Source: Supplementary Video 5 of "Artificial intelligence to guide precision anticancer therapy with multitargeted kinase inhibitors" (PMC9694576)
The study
The authors use a graph-based deep learning system to predict how cancer cell lines respond to kinase inhibitors, then test selected drug and cell line pairs by live imaging, counting labelled nuclei over 72 h and comparing with vehicle (DMSO) controls.

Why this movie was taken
It is one of the drug-treated recordings in those tests. The cells are DU 145, a human prostate cancer line, transduced with a lentiviral nuclear label (Incucyte Nuclight Red) so that nuclei appear red; the grey image shows the cells in transmitted light. They were seeded at 5000 cells per well in a 384-well plate, left overnight, then given XMD8-92, an inhibitor of ERK5 (BMK1) and BET bromodomain proteins, at 10 µM. Single panel, IncuCyte S3, 10× objective; field 1.75 × 1.29 mm, scale bar 400 µm. The printed clock runs from 0 to 3 days, about 2 h per frame judging from the frame count. The DMSO control is a separate movie.

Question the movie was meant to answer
What happens to the number and appearance of DU 145 cells over three days in this drug?

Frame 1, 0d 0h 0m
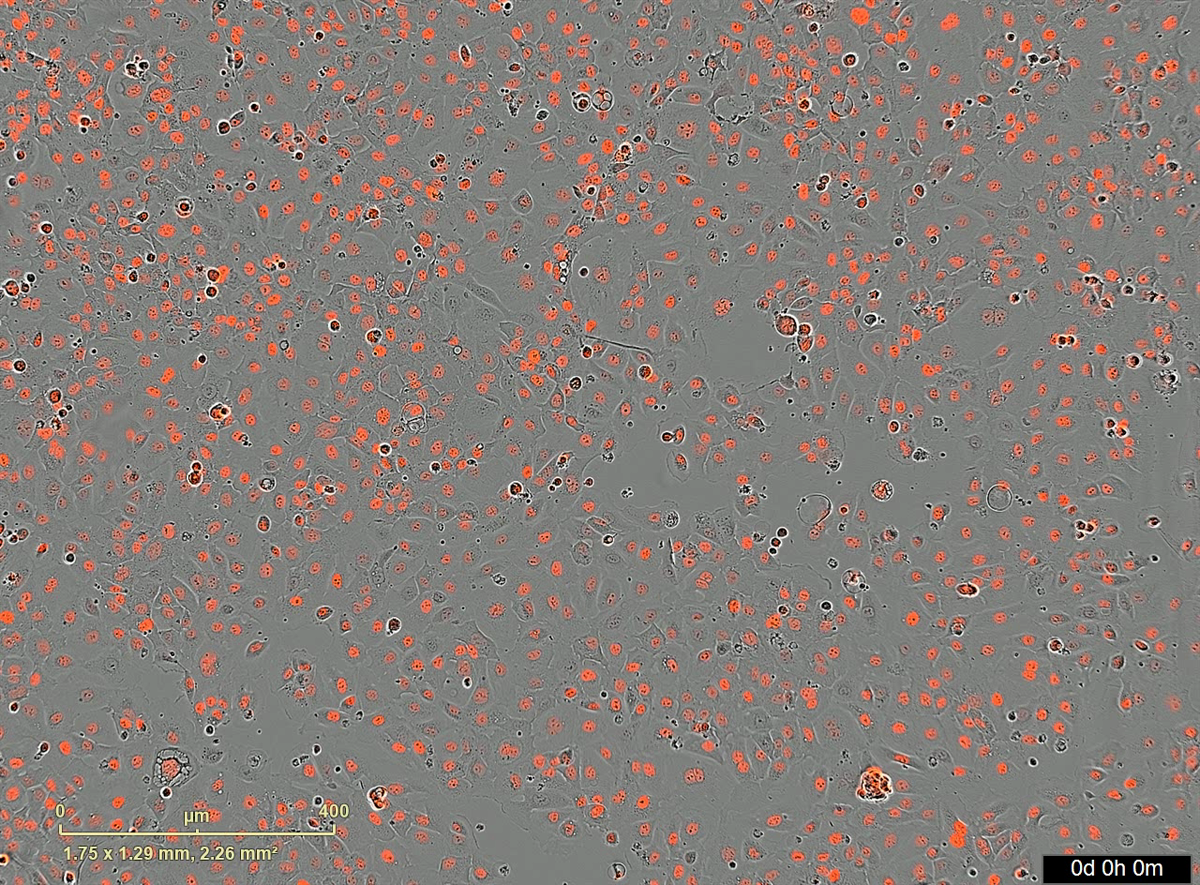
DU 145 cells are adherent, epithelial-like prostate carcinoma cells that spread on plastic, crawl and divide until they close into a sheet. In other work they are known to lack functional RB and to carry mutant p53, so their G1 brake is weak and they proliferate readily. Growth-factor signalling, including the MEK5-ERK5 branch, and BET proteins such as BRD4, which read acetylated chromatin and sustain transcription of genes such as MYC, can support that growth. XMD8-92 hits both, so the experiment asks whether the population stalls, dies or keeps expanding; the nuclear label makes each nucleus countable.

At time zero the cells have attached and form a dense but incomplete layer, with bare substrate still available, notably near the centre. Most are flat with thin lamellae, and their oval nuclei carry dark spots that are probably nucleoli, as expected of transcriptionally active interphase cells. Label intensity varies, and some cells show little, so counts will miss a few. A minority have unusually large nuclei, probably polyploid. Scattered round, refractile cells could be mitotic, poorly attached or dying, and vacuolated cells and small fragments suggest some death already. This is most likely left from seeding rather than a drug effect, and it sets the baseline.

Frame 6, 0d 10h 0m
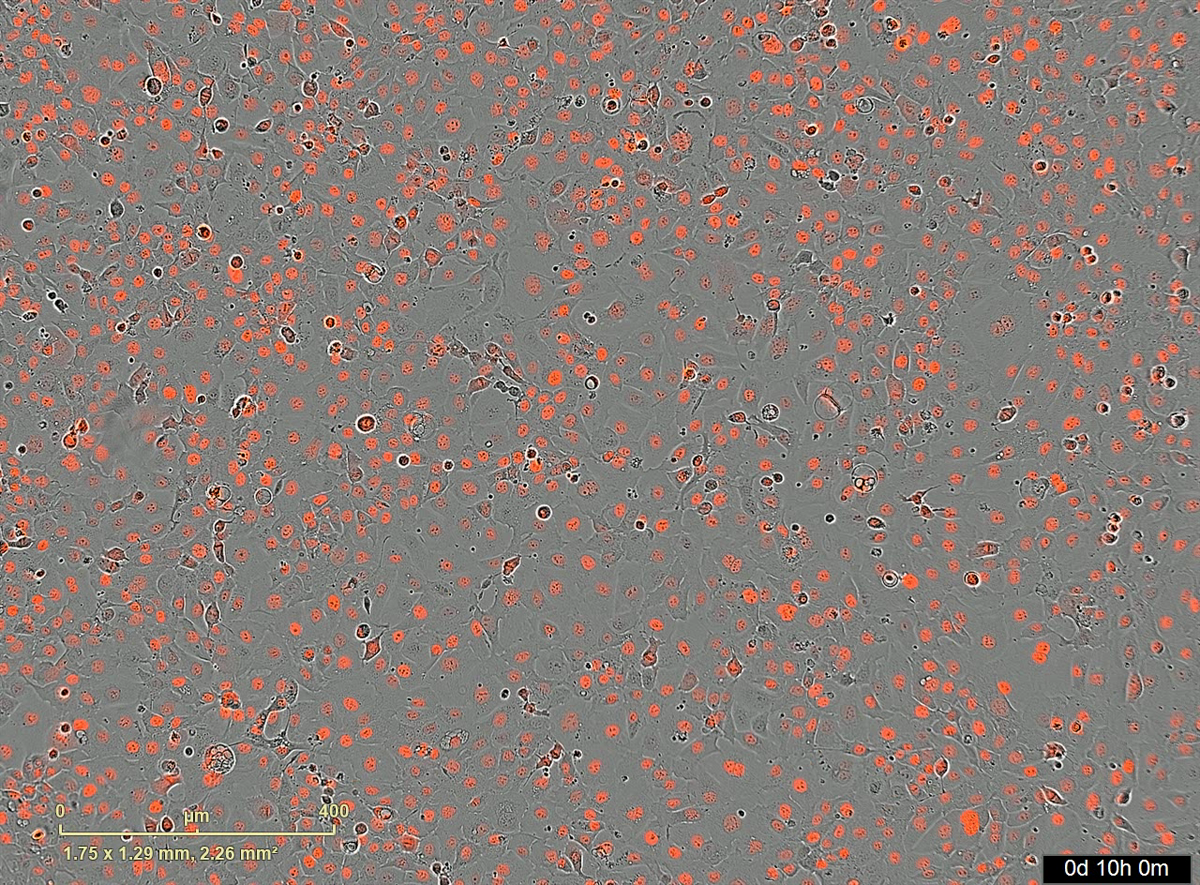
The DU 145 cells are still spreading and migrating, and they have evened out into an almost continuous layer. The bare patches, including the one near the centre, are largely covered within the first few hours, and low in the field a refractile clump opens into flat cells by 4 h. That is too fast for division in a line known to double in roughly a day or more, so actin-driven lamellae and crawling probably did most of it. Adhesion and motility survive early drug exposure, and so does division: labelled nuclei rise by about 15%, and near the centre one cell rounds at 4 h, is a tight pair at 6 h and has given way to flat nuclei by 8 h.

A second, later change runs against the spreading: by 8 to 10 h, more scattered cells have pulled in to dark, angular or spindle-shaped bodies with bright edges, beside neighbours that stay flat. The DMSO recording shows similar retraction at the same hours, so this is more likely a response to the culture or to crowding than early drug stress. Round cells have not piled up, which argues against a mitotic block so far. One large vacuolated cell low in the field stays round but persists.

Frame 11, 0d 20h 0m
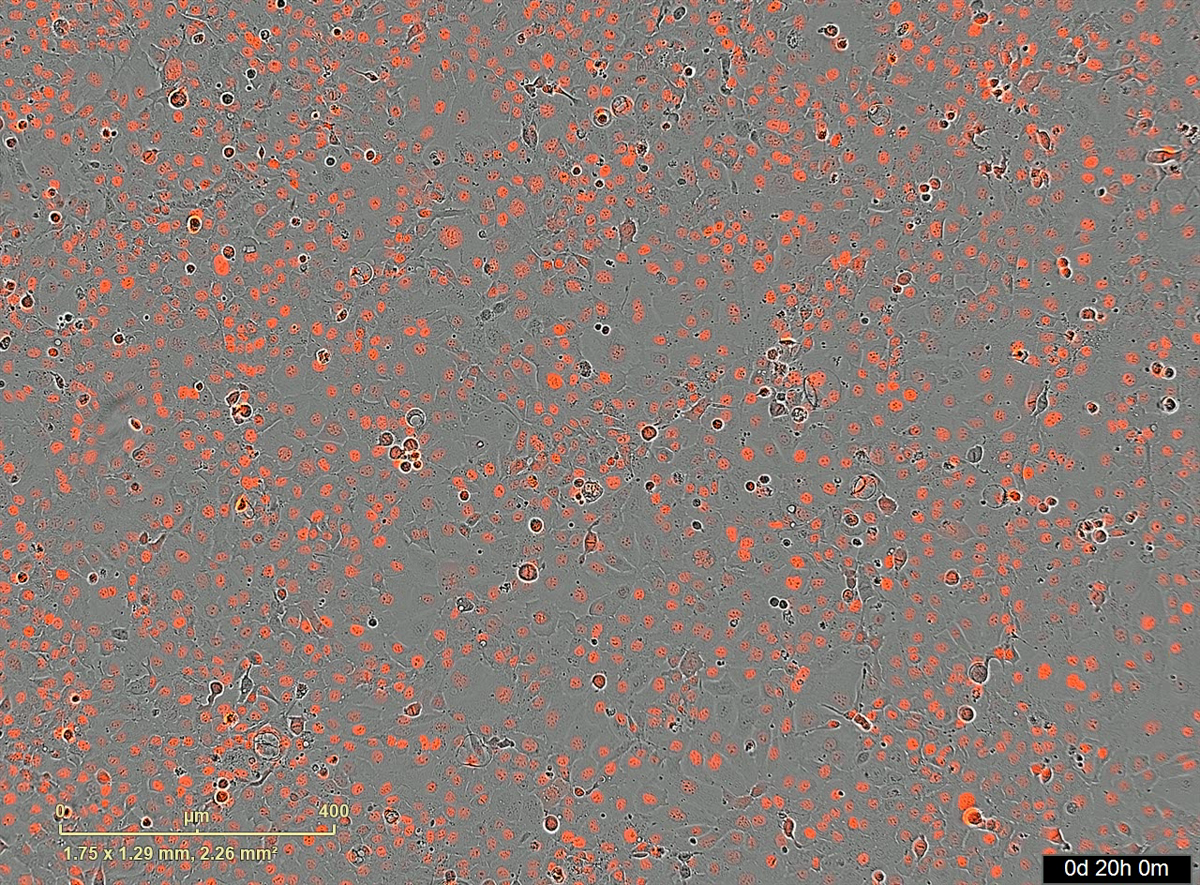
The DU 145 population is cycling and clearly expanding: by 20 h labelled nuclei are about a third more numerous than at 10 h and about half more than at the start. The DMSO well gains about a quarter over the same ten hours. Some rounded cells carry a bar-like chromatin band, probably a metaphase plate, and close pairs of round cells could be new daughters. Round cells do not accumulate steadily, so cells that enter mitosis appear to leave it. Twenty hours of XMD8-92 has therefore imposed neither arrest nor visible slowing, although weak G1 delay could be hidden by cells already committed to divide.

The retracted, angular cells look mostly transient: they appear in different places and are fewer by 20 h than at their peak near 12 h. Small openings beside retracting cells reseal within about 2 to 4 h, so neighbours keep working lamellae and adhesion. Low in the right half, a giant cell with a very bright nucleus abruptly rounds at 14 h; from 16 h an oversized nucleus lies there with a round, granular body beside it, perhaps a failed division or a dying neighbour. Some death continues, as small dark bodies and clumps of refractile cells remain, but division outpaces it. Most nuclei keep their dark nucleolus-like spots.

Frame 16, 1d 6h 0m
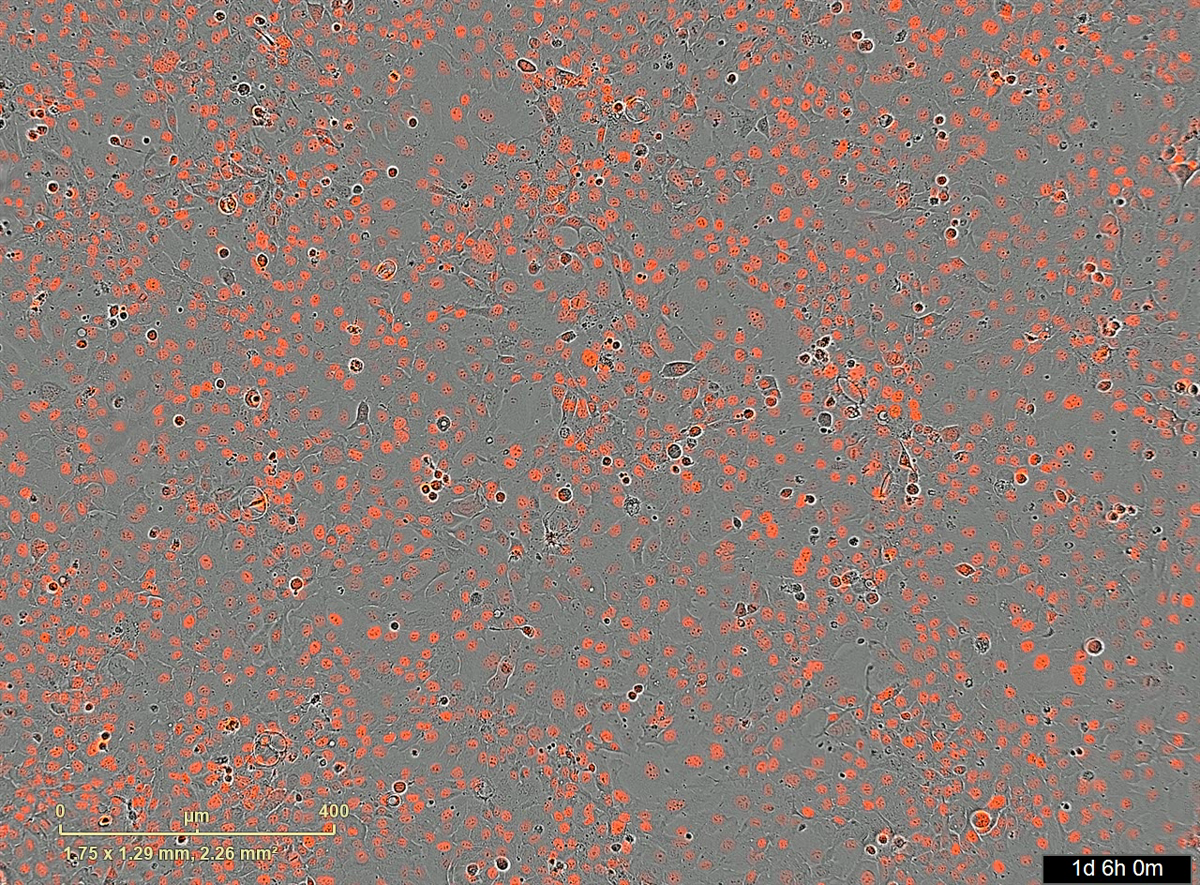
The DU 145 population is still growing under an intact sheet, but at about half the pace of the previous ten hours: labelled nuclei rise by roughly 14% between 20 and 30 h. The DMSO well slows to a similar rate, about 16%, so this slowing cannot be assigned to XMD8-92; a filling layer, or the end of an early wave of divisions, could explain both. Patches of retracted cells continue to appear and relax, including near the centre around 22 to 24 h, so most cells keep re-spreading.

A slower degenerative process affects a minority. Left of centre, one swollen, clear cell lasts until about 28 h, then begins to collapse at 30 h, probably dying. A nearby vacuolated cell keeps a bar-like nucleus for about 8 h, too long for ordinary metaphase; a vacuole or engulfed neighbour is probably squeezing it. I should therefore treat isolated chromatin bars as weaker evidence of mitosis than before. An oversized nucleus persists undivided, while most nuclei retain nucleolus-like spots.

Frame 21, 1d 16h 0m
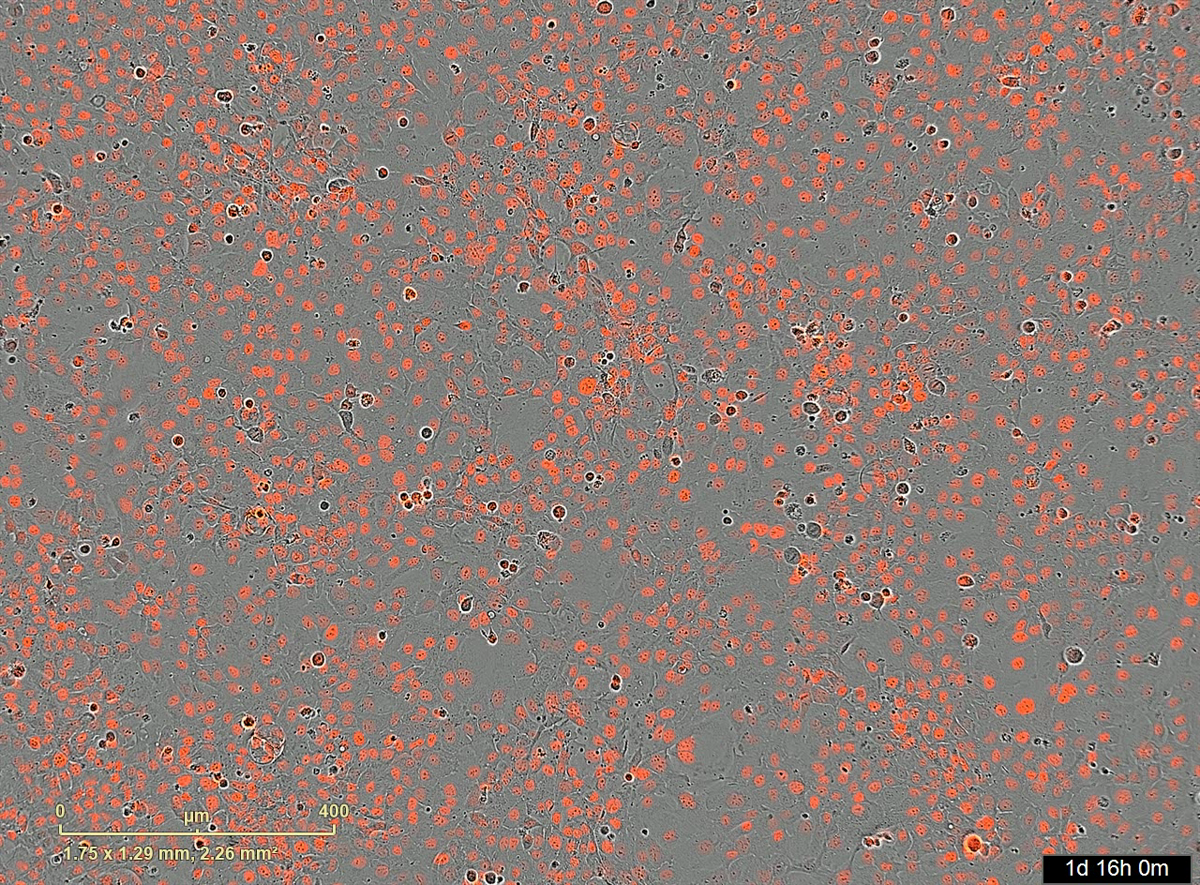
The DU 145 population keeps growing but slows again: labelled nuclei rise only about 6 to 7% across these ten hours, while the DMSO well gains about 13%. Division may be moving closer to balance with death, or fewer cells may be leaving G1. Partial loss of BET-dependent transcription or ERK5 signalling could do this. Crowding is a weaker explanation, because the DMSO well grew faster although it was denser, but this is one well against another. The sheet stays attached.

Death remains focal. Near the centre, a spindle-shaped cell present at 30 h draws in to a star-like body by 34 h; a rough, granular body near that spot at 40 h may be its remains, although crawling neighbours make identity uncertain. Clusters of small round cells left and right of centre persist throughout, far longer than a normal mitosis, so most are probably dying or dead cells resting on the layer.

The oversized nucleus at lower right still has not divided. Most flat cells keep oval nuclei with nucleolus-like spots, arguing against widespread nuclear collapse.

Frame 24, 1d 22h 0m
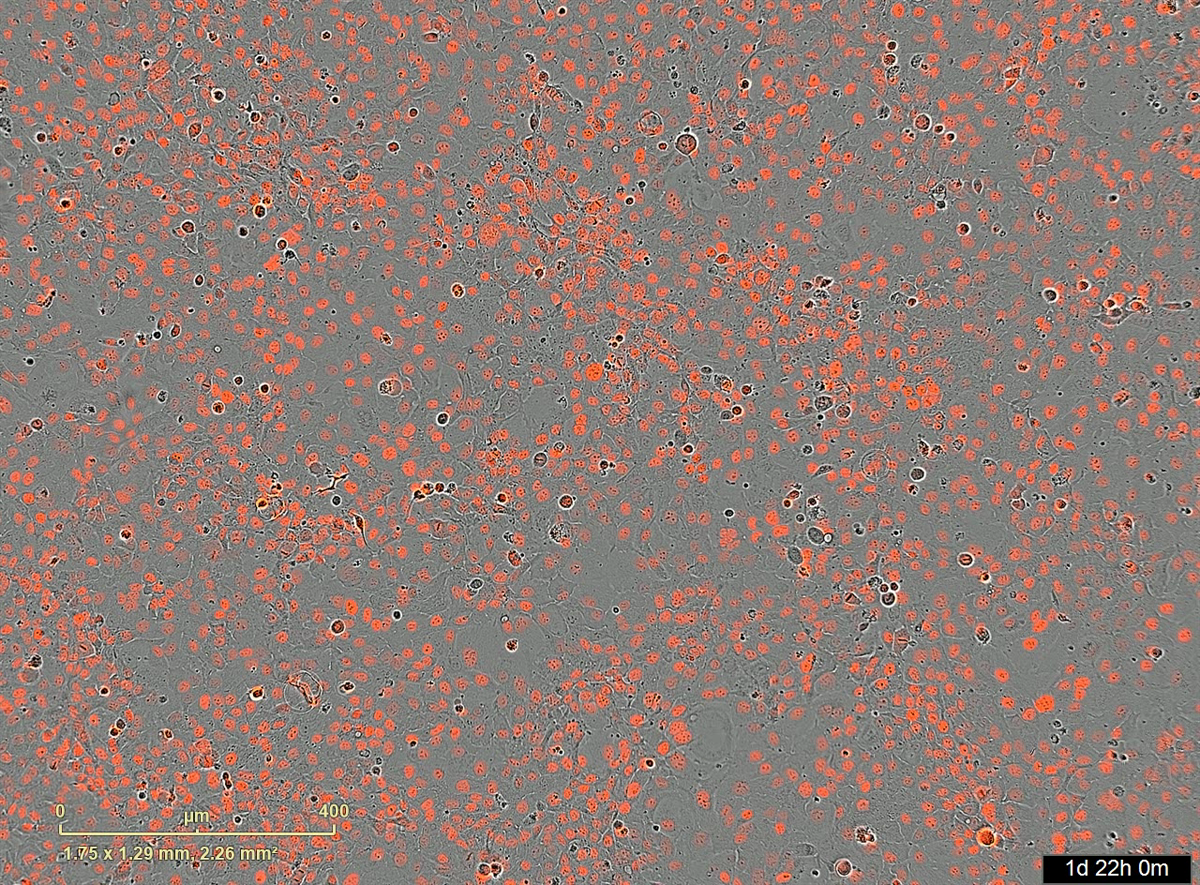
The DU 145 population is still dividing and growing slowly, with labelled nuclei about 4% more numerous than at 40 h. Just right of centre, two neighbouring cells with bright flat nuclei at 42 h have both rounded at 44 h, and four smaller nuclei lie in their place at 46 h. Two neighbours, probably sisters, have thus divided almost together, and rounding, chromosome separation and re-spreading took about four hours at most. By 46 h a very large cell above centre has newly rounded; its big, lobed nucleus of 44 h has condensed into a bar or branched figure. That is probably mitosis in a polyploid cell, with a risk of uneven segregation.

Large cells do not share one fate. The oversized bright nuclei near the centre and at lower right stay undivided, perhaps through endoreplication or failed cytokinesis; many carcinoma lines contain such cells without drug. The vacuolated cell above centre persists. The round clusters beside the centre also remain, supporting dead or dying cells over prolonged mitosis. Most flat cells keep nucleolus-like spots, giving no sign of widespread death or nuclear collapse.

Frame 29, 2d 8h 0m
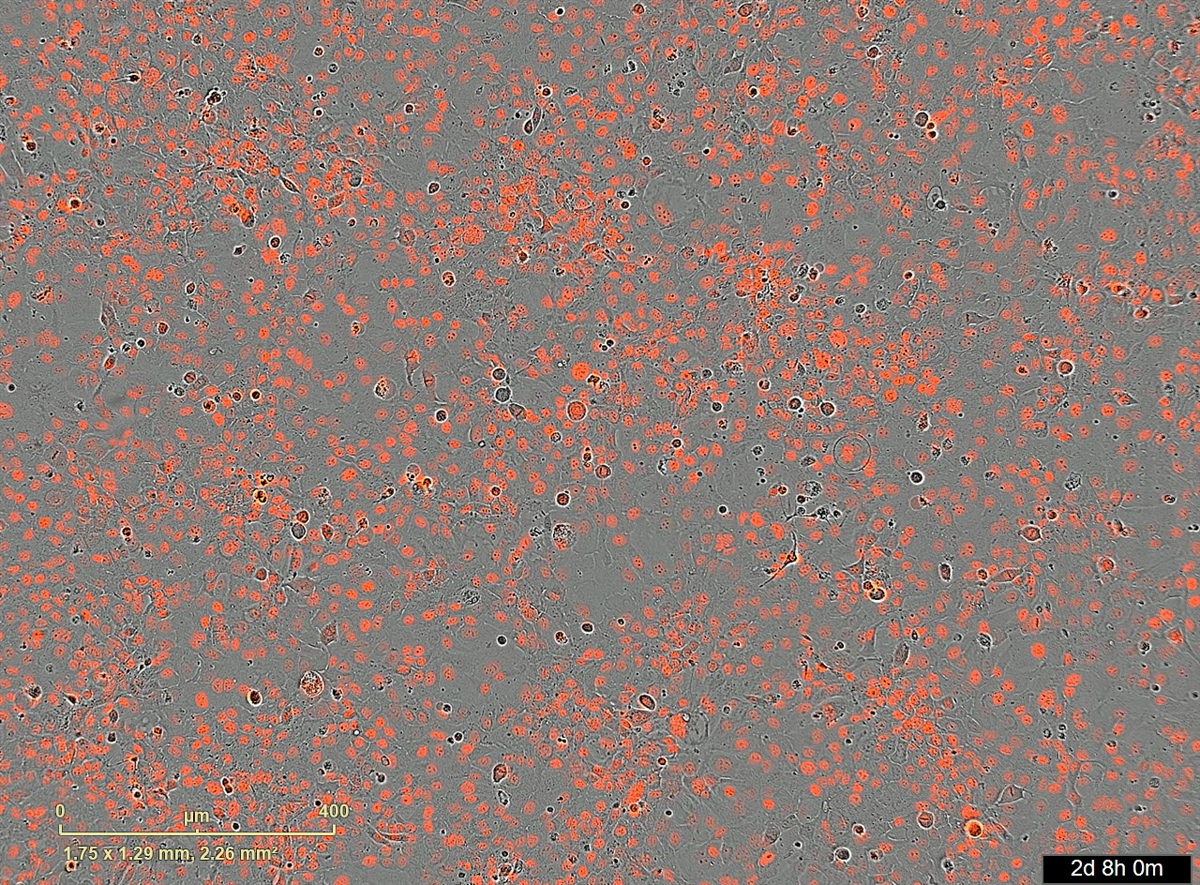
The DU 145 sheet stays attached and grows slowly, nuclei rising about 6 to 7% in ten hours, close to the DMSO rate now. Division continues, and large cells take part. The very large cell rounded above centre at 46 h is flat again by 48 h, where two nuclei of unequal size take the place of the one lobed nucleus and stay separate to 56 h. It most likely divided unequally, although a binucleate cell is possible. A different broad cell just below it keeps one oversized nucleus throughout. Another large cell rounds near the centre by 56 h and may be entering mitosis; close by, a smaller round cell carries a clear chromatin bar.

Low in the field, a giant clear compartment beside crowded bright nuclei contracts over ten hours to a wrinkled remnant, probably a vacuole or swollen cell losing fluid. Right of centre, a swollen clear cell collapses within two hours at 48 h into a dark, curved spindle that branches and turns granular over the next eight; a second one beside it collapses the same way at 54 h. These two are probably dying.

These failures remain focal: most flat cells keep oval nuclei with nucleolus-like spots. XMD8-92 may contribute, but polyploidy preceded it.

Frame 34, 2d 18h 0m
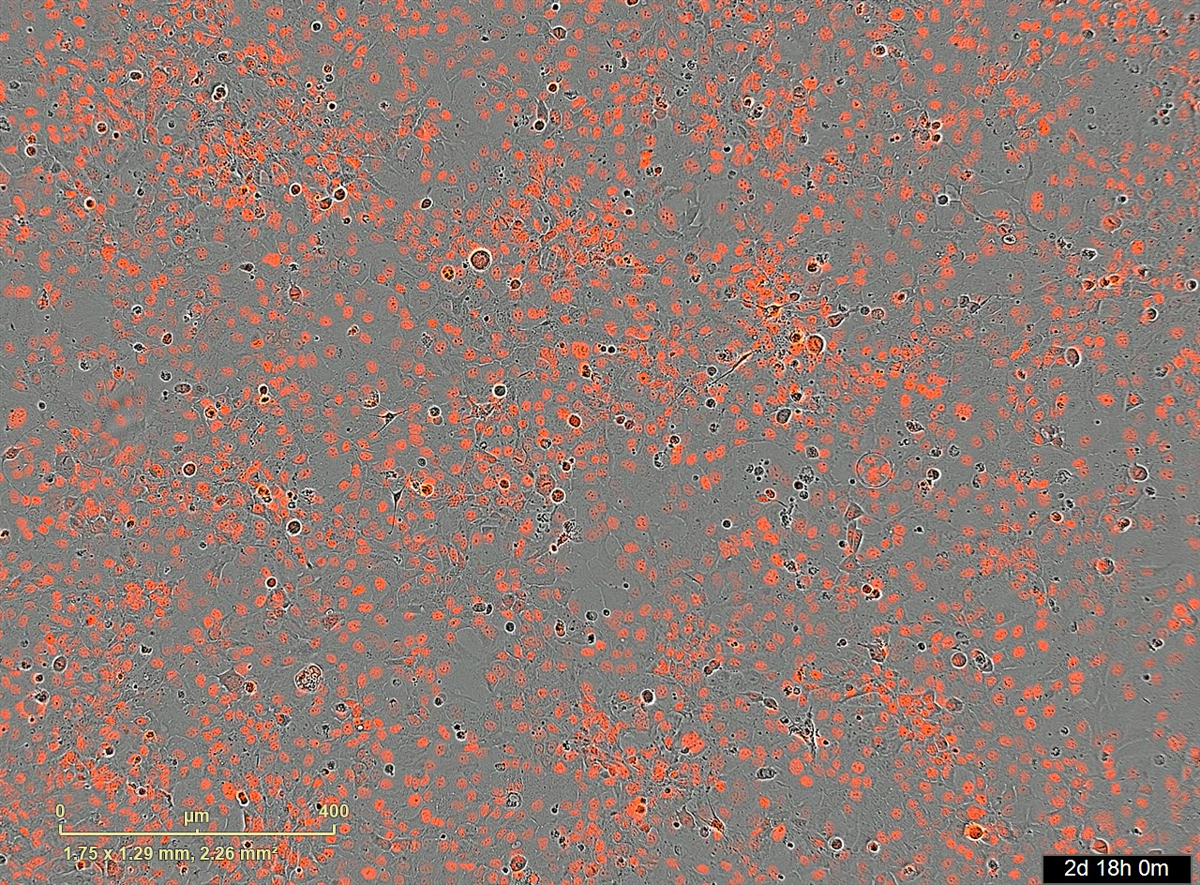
The DU 145 sheet is nearing balance, with labelled nuclei up only about 3% in ten hours, while visible failures are mainly in large or abnormal cells. The large cell rounding near the centre at 56 h becomes small and compact by 58 h and stays so to 66 h. I now read it as probably dying rather than entering mitosis. Below and right of centre, another large cell is round from 58 to 62 h, then turns rough and leaves an irregular, star-like remnant. The vacuolated cell just below centre breaks into granular clumps by about 62 h. The oversized nucleus at lower right disappears between 56 and 60 h, with only ordinary-sized nuclei left there; whether that cell divided or died is unclear.

A giant cell above and left of centre condenses its chromatin by 58 h, rounds by 60 h and remains round at 66 h. This is probably a delayed mitosis, perhaps because extra chromosomes or centrosomes keep the spindle checkpoint active. Right of centre, another giant cell shows a sharp chromatin bar from 62 to 66 h, so it too is slow in metaphase. Ordinary cells still divide: the one with a chromatin bar near the centre at 56 h is replaced by two nuclei at 58 h. Most flat cells remain attached with nucleolus-like spots, so XMD8-92 still causes no widespread killing.

